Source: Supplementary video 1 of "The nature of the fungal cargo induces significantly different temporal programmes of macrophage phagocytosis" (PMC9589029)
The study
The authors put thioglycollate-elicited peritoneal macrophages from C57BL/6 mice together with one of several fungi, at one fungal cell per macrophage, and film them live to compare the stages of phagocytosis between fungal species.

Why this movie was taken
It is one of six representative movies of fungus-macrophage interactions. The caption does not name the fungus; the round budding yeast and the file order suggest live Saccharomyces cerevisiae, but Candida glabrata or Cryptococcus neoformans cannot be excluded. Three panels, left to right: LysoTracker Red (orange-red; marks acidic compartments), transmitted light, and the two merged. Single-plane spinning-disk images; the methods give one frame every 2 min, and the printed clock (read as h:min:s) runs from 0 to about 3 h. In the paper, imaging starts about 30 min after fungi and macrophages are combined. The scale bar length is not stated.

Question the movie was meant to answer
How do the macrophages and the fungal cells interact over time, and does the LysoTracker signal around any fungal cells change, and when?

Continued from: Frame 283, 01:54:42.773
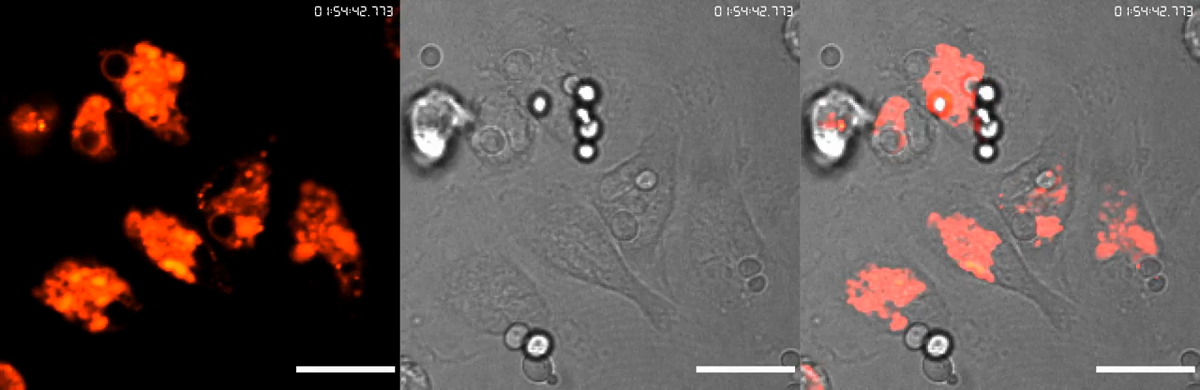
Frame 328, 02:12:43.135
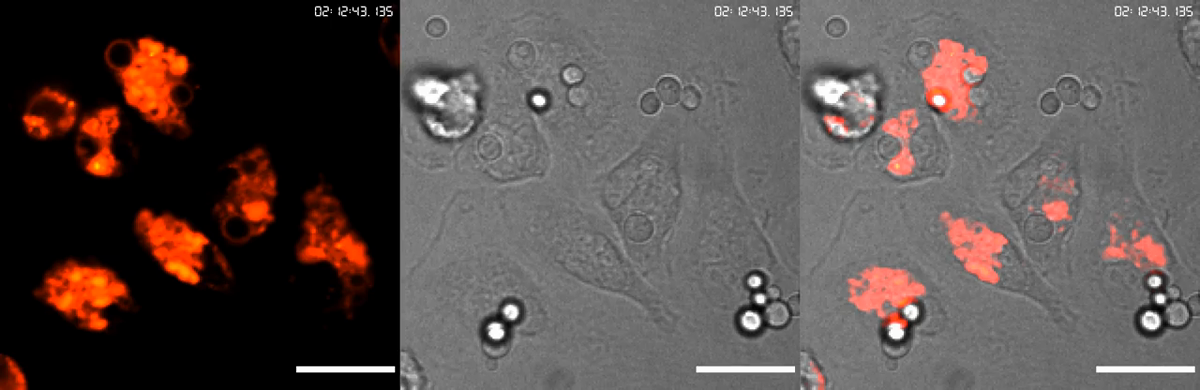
The upper macrophage appears to engulf and acidify a second yeast, the third capture seen in this movie. The free chain still swings against it at 2 h 2 min. By 2 h 4 min a larger yeast can be made out at the base of the chain, and by 2 h 6 min the rest of the chain is swinging away while this yeast stays, surrounded by a thin, complete LysoTracker ring. The ring persists at 2 h 8 and 12 min, so my earlier surface-contact reading no longer holds for that yeast. No yeast lay at this spot before the chain arrived, so it probably came from the chain, with V-ATPase delivered rapidly to its phagosome; the overlying chain hides the moment of closure. The smaller yeast beside it is not from the chain: it has sat over the lysosomes since about 20 min and still has no clear ring. The older phagosome keeps its own.

In the central macrophage, the second yeast loses its refractile look by 2 h 6 min as a faint rim becomes visible near its place, favouring a focus shift over escape.

The small macrophage's lysosomes form an hourglass between yeast and probable nucleus, still without bulk fusion. A large cluster of free yeasts arrives at the elongated macrophage's lower end, unringed, over the pair already there.

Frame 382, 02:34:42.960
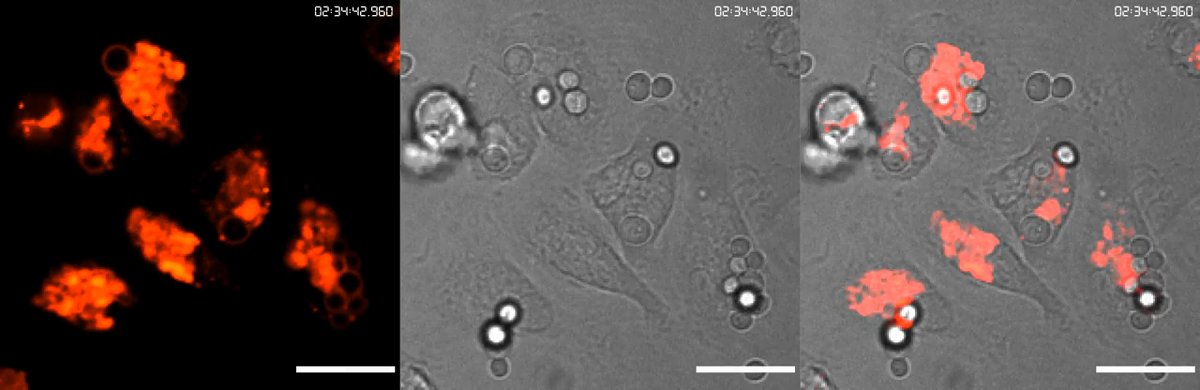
The elongated macrophage takes a group of yeasts into acidic phagosomes, the largest shift in yeast-associated LysoTracker so far. Its older pair is ringed at the start. A third adjoining ring is complete by 2 h 20 min, beneath the cluster of free, refractile yeasts lying on the cell. From about 26 min much of that cluster drifts off, and several yeasts left behind settle flat into the cell's plane. A large ring appears among them at 30 min, and by 34 min about six separate rings match yeasts in transmitted light. Dye staining of the walls is unlikely because free yeasts stay dark, including one refractile yeast still moving over the group. Near-simultaneous engulfment of a budded group with rapid V-ATPase delivery fits best, although the overlying cluster hides when each yeast entered. The rings stay weaker than the lysosomes, without visible bulk fusion.

The small macrophage shifts its ringed yeast to its lower end by 22 min as its lysosomes change from an hourglass to a column. The upper cell's older ring vanishes for one frame at 18 min and is back by 20 min, probably a focus shift because its second ring dims too. A free yeast settles against the central macrophage's upper tip and remains unringed, as do the lowest cell's yeasts, one of which is enlarging its bud.

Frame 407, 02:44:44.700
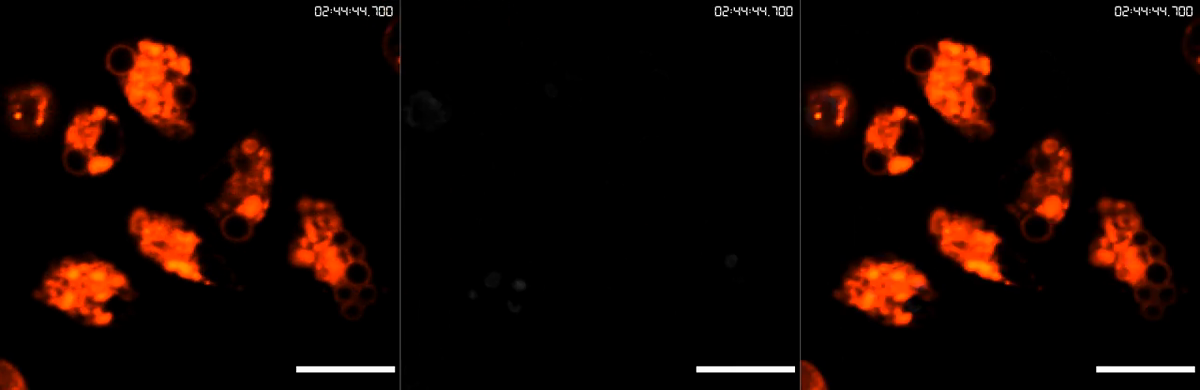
The central macrophage engulfs the free yeast at its upper tip and acidifies the new phagosome within one frame. At 34 min this yeast is still refractile and outside. By 36 min it lies flat within the cell's outline, pressed against the older second yeast, with a thin, hollow LysoTracker ring already around it. The ring stays hollow and weak, and fainter at 42 min. At 44 min the signal there rises sharply: the rim is bright and dye also covers the centre, so far more dye has reached this compartment within 2 min than in any other yeast phagosome. Fusion with lysosomes, or loss of the yeast's own barrier, could explain that; transmitted light is lost in this frame. The older yeasts in the same cell stay hollow.

The elongated macrophage keeps its group of yeasts in acidic phagosomes. The yeasts remain separately ringed rather than sharing one lysosomal space, and the rings are still weaker than the lysosomes, so bulk fusion is not visible.

The small macrophage splits its lysosomes again. From 38 to 40 min part of the column condenses into a bright block beside the yeast, and by 44 min the cell is rounder, with this block and the main mass bordering the probable nucleus. The yeast's ring stays weak. Both upper-cell rings persist; the lowest cell's yeasts rearrange, unringed.

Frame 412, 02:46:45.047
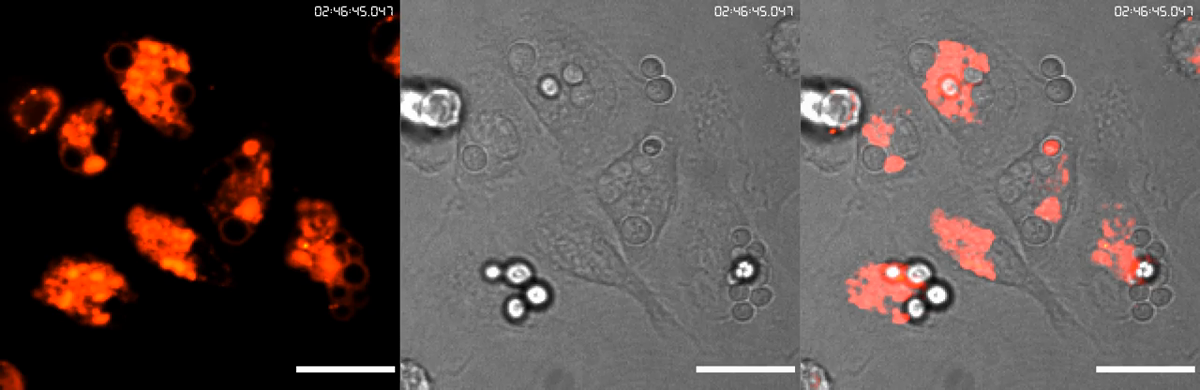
The yeast just engulfed at the central macrophage's tip has now filled with acid-trapped dye, about 10 min after it entered. At 2 h 44 min LysoTracker marked a bright rim with a dimmer, patchy centre; by 46 min the dye fills a disk almost evenly and about as brightly as many lysosomes. The disk coincides with the yeast in transmitted light, whose body has turned from pale to dark and compact since 42 min. This differs from the hollow rings elsewhere. The simultaneous change in the yeast's own optics suggests that the yeast, not only its phagosome, has changed: loss of wall and membrane integrity after lysosomal fusion would let dye enter and would fit killing. An acidic compartment overlying the yeast is less likely given the match in outline, but no viability marker is present, so death is unproven. The large yeast in the same cell keeps its hollow, weak ring, and so does the yeast touching the filled one, so any such change is confined to one compartment.

In the elongated macrophage, transmitted light again shows several yeasts around the adjoining rings, supporting multiple phagosomes, though the lowest rings are faint. The thick cell's acidic vesicles line a dark central body, possibly its nucleus. The lowest cell's yeasts remain unringed.

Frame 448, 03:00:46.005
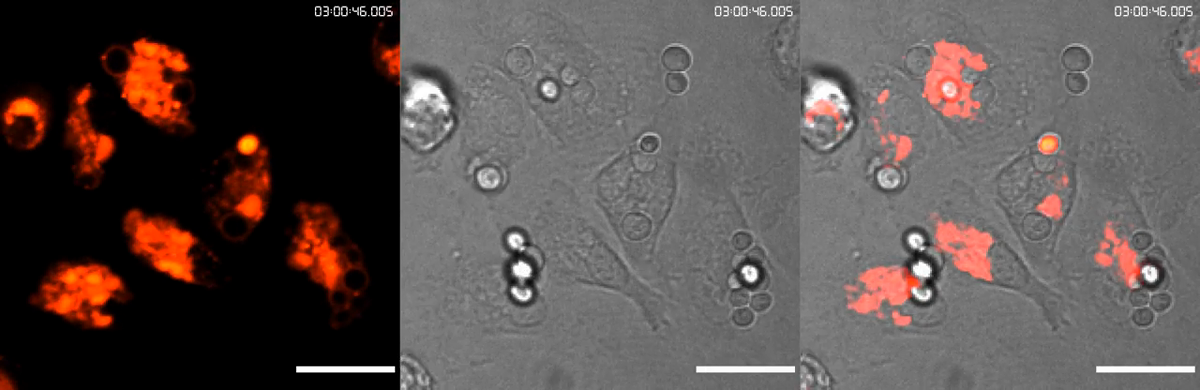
The central macrophage's tip yeast stays filled with dye and keeps gaining it, so the filling was not a one-frame effect. LysoTracker covers the whole yeast in every frame and by 3 h outshines the large acidic compartment in the same cell, while the yeast stays dark and compact in transmitted light. This strengthens the reading of a yeast whose wall and membrane have become permeable in a fused phagolysosome. Dye in the yeast's own vacuole alone should leave part of the body dark, and an overlying lysosome should not match its outline for 14 min, so both are less likely. Killing is still unproven without a viability marker. The large yeast and the neighbouring one in the same cell stay hollow and weakly ringed, so phagosomes in one cell differ in fate.

The thick macrophage gathers scattered acidic vesicles into a cap beside its dark centre from about 52 min, probably by microtubule transport and fusion among lysosomes. The small macrophage stretches out, drawing its lysosomes into a thin column; its yeast turns refractile at the lower end and the ring blurs, as in earlier focus shifts. The upper and elongated cells keep their rings; the lowest cell's yeasts remain unringed.

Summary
Macrophages bind yeast, enclose it by actin-driven engulfment, then acidify the phagosome with proton pumps and lysosomal fusion (known from other work). Because filming began about 30 min after mixing, the central and elongated macrophages already had faintly LysoTracker-ringed yeasts at 0 min. The upper macrophage gave the first visible capture: a large yeast outside at 14 min, flat in the cell at 16 min, ringed at 18 min. The small macrophage followed, with contact at 20 min, yeast inside at 22 min and a complete ring at 24 min. It then carried this yeast while its shape and lysosomes changed repeatedly; ring losses mostly tracked focus. The elongated cell's second yeast gained a faint ring by about 1 h 10 min. The upper macrophage took a second yeast from a chain by 2 h 6 min, and the elongated macrophage's rings rose from three at 2 h 20 min to about six by 2 h 34 min. The central macrophage engulfed a yeast at its tip by 2 h 36 min. That phagosome was hollow at first, then filled with dye at 2 h 44–46 min as the yeast darkened in transmitted light, and brightened until 3 h. All other clear rings stayed hollow and weaker than nearby lysosomes. The lowest macrophage's yeasts never gained rings, and one of them grew a bud.

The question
The movie largely answers this. Yeasts drift, touch and sometimes enter macrophages, and LysoTracker around some does change. In the three clearest captures (14–18 min, 20–24 min, 2 h 34–36 min) a ring follows entry within about one frame, so acidification can begin within about 2 min. This agrees with bone-marrow macrophages, where most fungal phagosomes are LysoTracker-positive within 10 min of engulfment (PMC6687134). At 2 h 6 min and 2 h 20–34 min overlying yeasts hide the exact entry. Established rings mostly persist without clear brightening, and contact alone often brings none. One phagosome instead filled with dye about 8–10 min after entry. A single plane, 2-min sampling and the late start limit timing; the upper cell's first ring even vanished for single frames at 50 min and 2 h 18 min and returned. LysoTracker brightness does not give pH, and killing and fungal identity remain unproven.

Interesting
The dye-filled yeast at the central macrophage's tip has probably become permeable, because its whole body fills as its own optics change, while two older yeasts in the same cell stay hollow-ringed. A yeast in another movie of the series also darkens and fills. Confidence is fairly high that its state differs, moderate that it was damaged, low that it was dead. Z-stacks with a yeast viability reporter and a wall stain would test this.

Hollow rings stay weaker than lysosomes, for about 2.5 h in the small and upper macrophages. This could mean limited lysosomal fusion or fungal restraint of maturation, but a thin space around a yeast also holds little dye. Viable Candida glabrata is reported to stay in non-acidified phagosomes that do not fuse with pre-labelled lysosomes, while heat-killed yeast is found in acidified ones (PMC4006850), so fungal restraint is a real possibility in some species. The pattern is clear, its cause uncertain. Ratiometric pH dye on yeast, LAMP1 imaging and preloaded lysosomal dextran, comparing live with killed yeast, would separate these.

The lowest macrophage shows repeated yeast contact without rings, and a touching yeast buds and enlarges its bud from about 1 h 40 min to 2 h 36 min, so it is probably alive. Weak adhesion, low receptor engagement or prior loading could explain the lack of uptake. Confidence in the absence of visible acidification is fairly high, in the cause low. Outside-only wall staining and receptor labelling or blocking would test it.

